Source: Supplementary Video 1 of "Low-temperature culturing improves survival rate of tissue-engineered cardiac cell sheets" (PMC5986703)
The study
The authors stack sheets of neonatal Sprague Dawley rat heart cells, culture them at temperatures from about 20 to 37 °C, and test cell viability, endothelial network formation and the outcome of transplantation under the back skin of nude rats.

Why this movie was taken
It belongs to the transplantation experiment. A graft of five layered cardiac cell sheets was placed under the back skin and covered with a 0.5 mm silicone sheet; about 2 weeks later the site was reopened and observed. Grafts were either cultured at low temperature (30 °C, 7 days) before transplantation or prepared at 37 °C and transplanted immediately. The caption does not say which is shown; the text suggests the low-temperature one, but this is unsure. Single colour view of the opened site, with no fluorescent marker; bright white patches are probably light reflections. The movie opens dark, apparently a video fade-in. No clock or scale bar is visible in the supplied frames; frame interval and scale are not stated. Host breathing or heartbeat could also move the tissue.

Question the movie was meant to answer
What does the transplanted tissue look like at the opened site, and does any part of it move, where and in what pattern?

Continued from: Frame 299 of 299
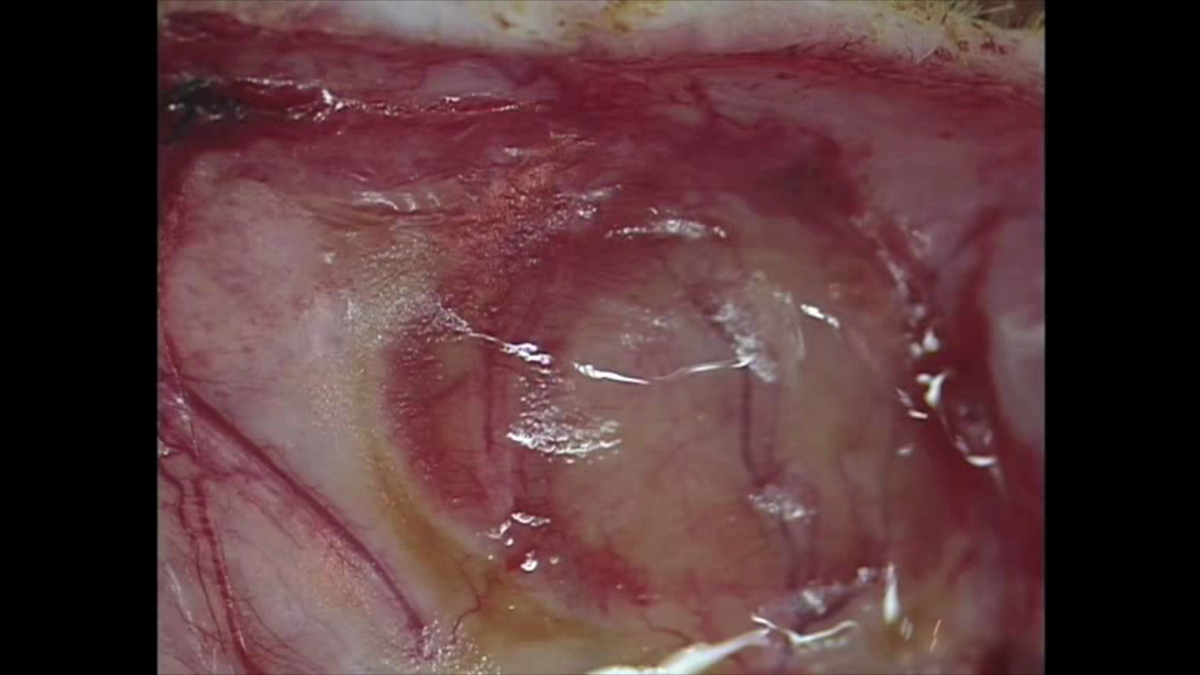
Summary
A patch of tissue inside the rounded, presumed graft area draws together and relaxes repeatedly beside a nearly still host bed. The likeliest engine is the grafted rat cardiomyocytes: one cell's action potential spreads through gap junctions, calcium release shortens the sarcomeres, and calcium removal lets them relax. None of these molecular steps was imaged. Stacked rat cardiomyocyte sheets are known to beat spontaneously under rat skin, with potentials distinct from the host heart's (PMC7795136).

After a title card, the tissue rests from frame 93 to about 108, while the fade-in brightens the scene through the first frames. Twitches then start near frames 109, 164, 211 and 260, with intervals of 55, 47 and 49 frames. Each peaks about eight frames after onset, is half relaxed by about 15-18 frames, and ends in a slow tail, still about a tenth of the peak 30 frames after onset, shared by the crescent and the opposite flank. The blood-rich crescent moves inward while the pale centre moves toward it, the upper and lower borders approach each other, and the crescent and borders pucker. The movie ends during the fourth tail, too early to expect a fifth twitch. Branching vessels lie in and around the border, but blood flow into the graft was never shown.

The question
The movie answers this partly. The presumed graft appears as a pale, translucent, rounded area with vessel-like lines across it and a patchy, blood-rich border; frames 98 and 209 show it at rest. It does move, in four closely similar twitches. The crescent and the long vessel across the centre approach each other, the vessel by about half its own width, so the tissue between the crescent's outer edge and that vessel shortens by about 3%. The far half is carried along, and tissue beyond the opposite flank is drawn in too. Host tissue beside the crescent moves only about a sixth as far as the crescent, toward the graft, and the cut skin hardly at all. Frames 111, 167, 214 and 263 show rising contraction, and frame 229 shows incomplete relaxation against the rest of 209. Graft beating is the likeliest cause: convergence from several sides is hard to get from breathing or a pulse, though locally transmitted breathing isn't fully excluded. The rate is unknown without a clock, and nothing here identifies the culture temperature or compares the two treatments.

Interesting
First, wrinkling is strongest along the blood-rich rim, but shortening reaches from the crescent into the middle of the area, while the far half moves almost as one piece. Contractile muscle may therefore extend well into the centre on the crescent side and be sparser beyond it. My confidence is moderate for the movement and low for the cause, because the tracked vessels may lie in a capsule over the sheets. Troponin T and endothelial staining across the whole area, with a perfused lectin to mark flowing vessels, would test it.

Second, intervals vary while the twitch's extent and time course stay almost constant. This could mean an unsteady pacemaker driving a well-coupled patch. My confidence is moderate for the pattern but low for the cause, with only three intervals. Long simultaneous recordings of graft and host electrocardiograms and host breathing would test it; optical mapping could locate the pacemaker.

Third, relaxation has a fast and a slow phase throughout the area. The slow tail may be viscoelastic recoil of graft and capsule, or a slow end to the muscle's own relaxation. I have no strong preference, since crescent and opposite flank share it. Calcium imaging with surface strain tracking would separate them.

